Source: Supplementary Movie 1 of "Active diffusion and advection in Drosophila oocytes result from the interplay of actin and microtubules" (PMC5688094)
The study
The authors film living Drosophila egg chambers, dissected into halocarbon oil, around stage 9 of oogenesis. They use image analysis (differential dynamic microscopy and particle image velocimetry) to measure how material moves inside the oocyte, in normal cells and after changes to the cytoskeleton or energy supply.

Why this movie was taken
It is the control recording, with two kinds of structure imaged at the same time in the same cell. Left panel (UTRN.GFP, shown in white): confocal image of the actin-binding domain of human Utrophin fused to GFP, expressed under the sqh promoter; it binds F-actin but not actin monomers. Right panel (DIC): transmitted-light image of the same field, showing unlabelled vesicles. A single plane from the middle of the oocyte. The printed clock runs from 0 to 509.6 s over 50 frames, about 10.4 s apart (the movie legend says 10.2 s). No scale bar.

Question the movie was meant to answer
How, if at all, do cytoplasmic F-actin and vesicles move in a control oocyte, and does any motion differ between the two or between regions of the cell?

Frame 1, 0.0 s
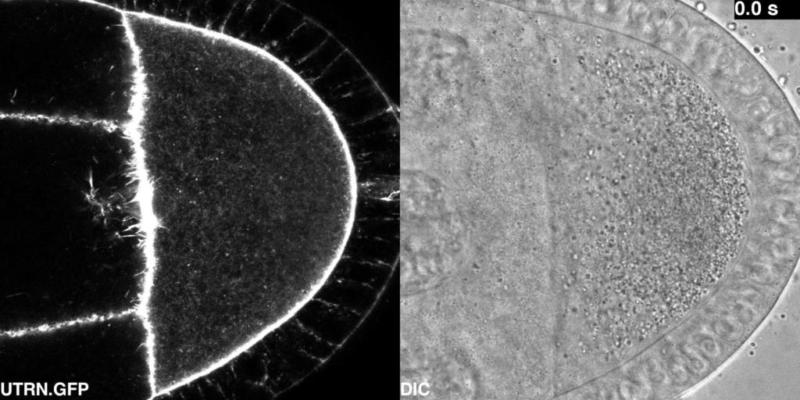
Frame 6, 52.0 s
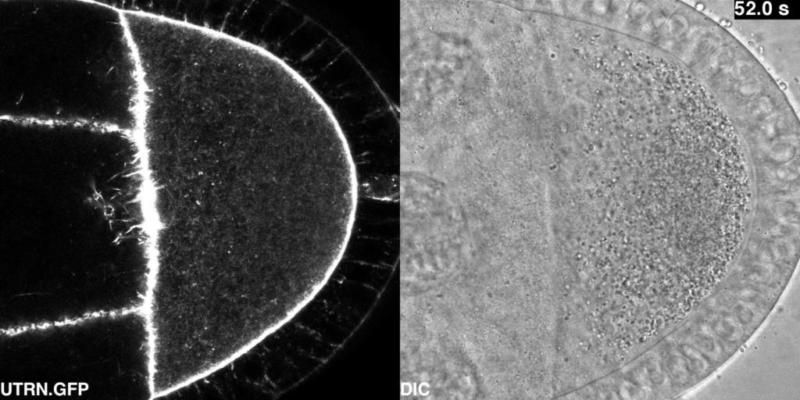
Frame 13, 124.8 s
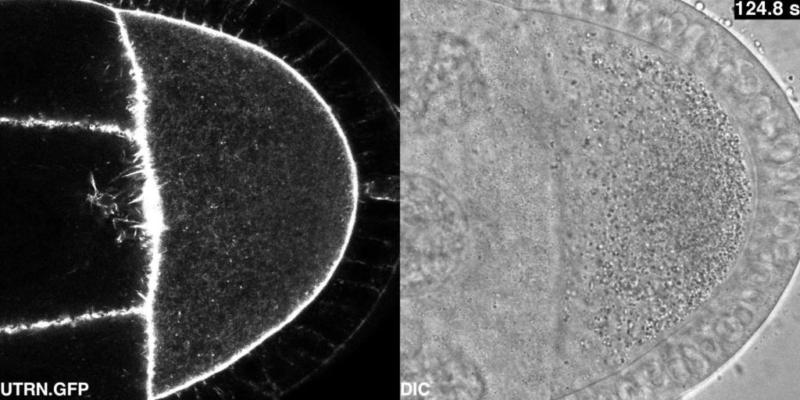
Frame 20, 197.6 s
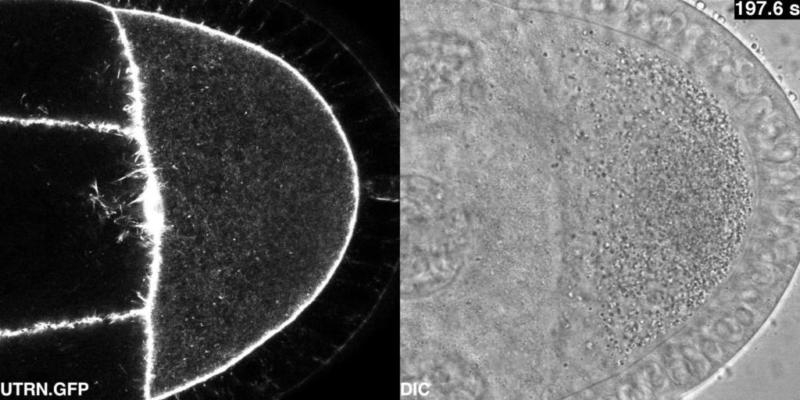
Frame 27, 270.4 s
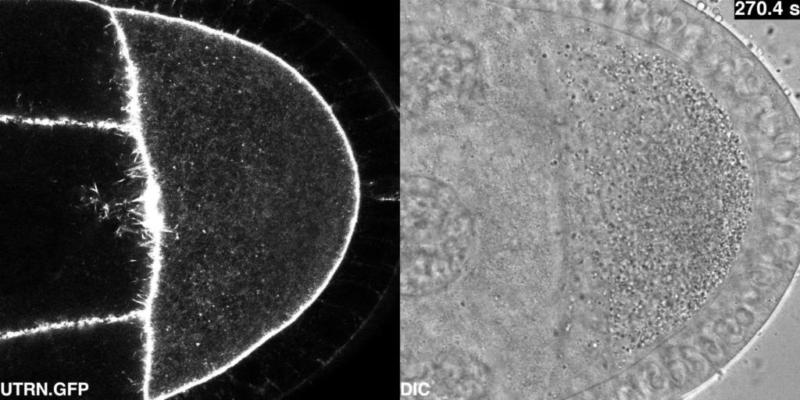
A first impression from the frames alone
The internal F-actin mesh is carried with the vesicles in one shared flow that is weaker posteriorly. Seen: the Utrophin-GFP texture and the unlabelled vesicles drift in the same local directions. My earlier measurements gave a time-averaged flow-map correlation of about 0.9 and vesicle speeds of about 1.6% of oocyte length per minute anteriorly against 0.8% posteriorly. Known: kinesin-1 on microtubules drives streaming, and an actin mesh restrains it. Inference: the mesh is not a fixed scaffold through which vesicles pass. It moves as part of the fluid, so its restraint would act as viscosity or load rather than as an anchored sieve. The posterior slowing fits sparse microtubules, but crowding by vesicles could also cause it.

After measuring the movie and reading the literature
Egg-cell actin mesh drifts with its vesicles
In one living fly egg cell (1 of 1 control filmed this way), the fine internal actin network and the vesicles swirl along the same local currents, more than twice as slow in the rear half; the paper had already reported equal average speeds and a slower rear.

First, the limits. Only one control cell was filmed in both channels, and no test here can separate viscosity from tethering.

The stage 9 fly oocyte holds a fine F-actin mesh that restrains kinesin-driven flow. The reader proposed that the mesh is itself carried with the vesicles, in a current that weakens toward the posterior.

The observation holds in that cell (1 of 1). Measured separately, Utrophin-GFP and DIC flow maps correlate at 0.89; shuffled or rolled maps reach at most 0.17, and removing drift and expansion leaves 0.88. The channels also change together in 7 of 7 blocks of about 70 s. Bleed-through is unlikely, as pixel textures barely correlate (0.02). Speeds in the posterior half are about 40% of anterior ones for both. Agreement is weaker in the rearmost quarter (0.63) and at longer lags (0.65 at lag 3).

Is any mesh standing still? In the 20 fastest windows the stationary signal over 20 s is 0.005, while adding 5% static texture gives 0.055. So resolvable actin there is not a fixed scaffold. Faster-renewing or unresolved filaments, and the slow posterior, escape this test.

The perturbed cells reduce the agreement without abolishing it. Without microtubules it is 0.77 overall and 0.30 posteriorly; with ATP depleted, most of what remains is cell deformation. Slow correlated motion without microtubules counts against a purely microtubule-driven account. Mitochondria also slow posteriorly; the Movie 5 control does so only in its last quarter, and spire flows fastest in the third.

The cause of the posterior slowing stays open. Sparse microtubules fit somewhat better than crowding: at matched position, stronger DIC texture does not go with slower motion, though that is a rough density measure. Shot RNAi abolishes the gradient, but also thins the mesh, and some gradient persists in the colchicine cell, mostly removed by affine correction.

As for mechanism, vesicles tied to a moving mesh would look the same as both drifting in fluid. Dahlgaard et al. already listed viscosity, cargo tethering and microtubule anchoring.

The source paper has the core. Fig. 2f plots equal actin and vesicle speeds per cell, and the text attributes both to advection and calls the mesh unstable. It reports 45 against 28 nm/s anterior and posterior, after a reviewer raised it. What is left is the local match, which the authors could not get by PIV, and the stationary-texture bound: added resolution on a published conclusion, so I score it low.

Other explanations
1. Whole-cell drift or swelling: about 0.01; r stays 0.88 after affine removal.
2. Bleed-through, or GFP merely outlining vesicles: about 0.03; texture correlation 0.02, GFP against DIC variance -0.02.
3. Vesicles tethered to a moving mesh, rather than both carried by fluid: about 0.3 as a contributor; co-motion looks the same, and the paper finds coupled diffusion.
4. An anchored mesh that renews within 10-20 s, or is too fine to resolve, or sits in slow regions: about 0.15. Actin texture correlation falls to 0.23 by 30 s anteriorly but stays 0.41 posteriorly, where a static part cannot be separated from slow flow.
5. Vesicle crowding slows the posterior: about 0.25 as a contributor. For: speed falls with DIC variance before correction (rho -0.36). Against: at matched position and wall distance it is +0.24, while position keeps -0.72. Movie 2 gives -0.07 (vesicles) and -0.24 (actin). DIC variance is a poor density measure.
6. No-slip near the posterior wall: may contribute in the last quarter; wall distance alone explains little (rho 0.06; partial 0.27).
7. Actin truly outruns vesicles (ratio 1.24, CI 1.12-1.33): about 0.1; thicker DIC depth averaging is likelier, and the paper plots equality.

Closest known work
Nearest: PMC5688094 (source, opened). Same: equal actin and vesicle speeds per cell, shared advection, slower posterior vesicles, mesh not stable. Left as new: local vectors, shared ~70 s changes, the actin gradient and a stationary-texture bound, in 1 cell.
PMC2034408 (Dahlgaard 2007, opened in passages). Same: the mesh restrains kinesin-driven flow; its Discussion already proposes viscosity/drag, tethering of cargoes (favoured) or anchoring of microtubules. Differs: in the passages read the mesh is stained in fixed cells and its motion is not measured.
PMC13622435, PMC7616086, PMC10866705: search openings only, not opened; about streaming or cortical flow.

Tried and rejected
Drift, swelling, fixed pattern, bleed-through and shuffled-place nulls did not explain the match. Lag-3 actin velocimetry is unreliable because texture decorrelates. The first Movie 2 analysis included the nucleus edge and gave bad vectors (r 0.49, affine-corrected 0.28); with the nucleus masked, 0.69 and 0.52. Movie 5 at lag 2 sits near its noise level; lag 8 was read. Actin outrunning vesicles was not pursued. Checks failed as scripts and were rerun as 12 and 18.

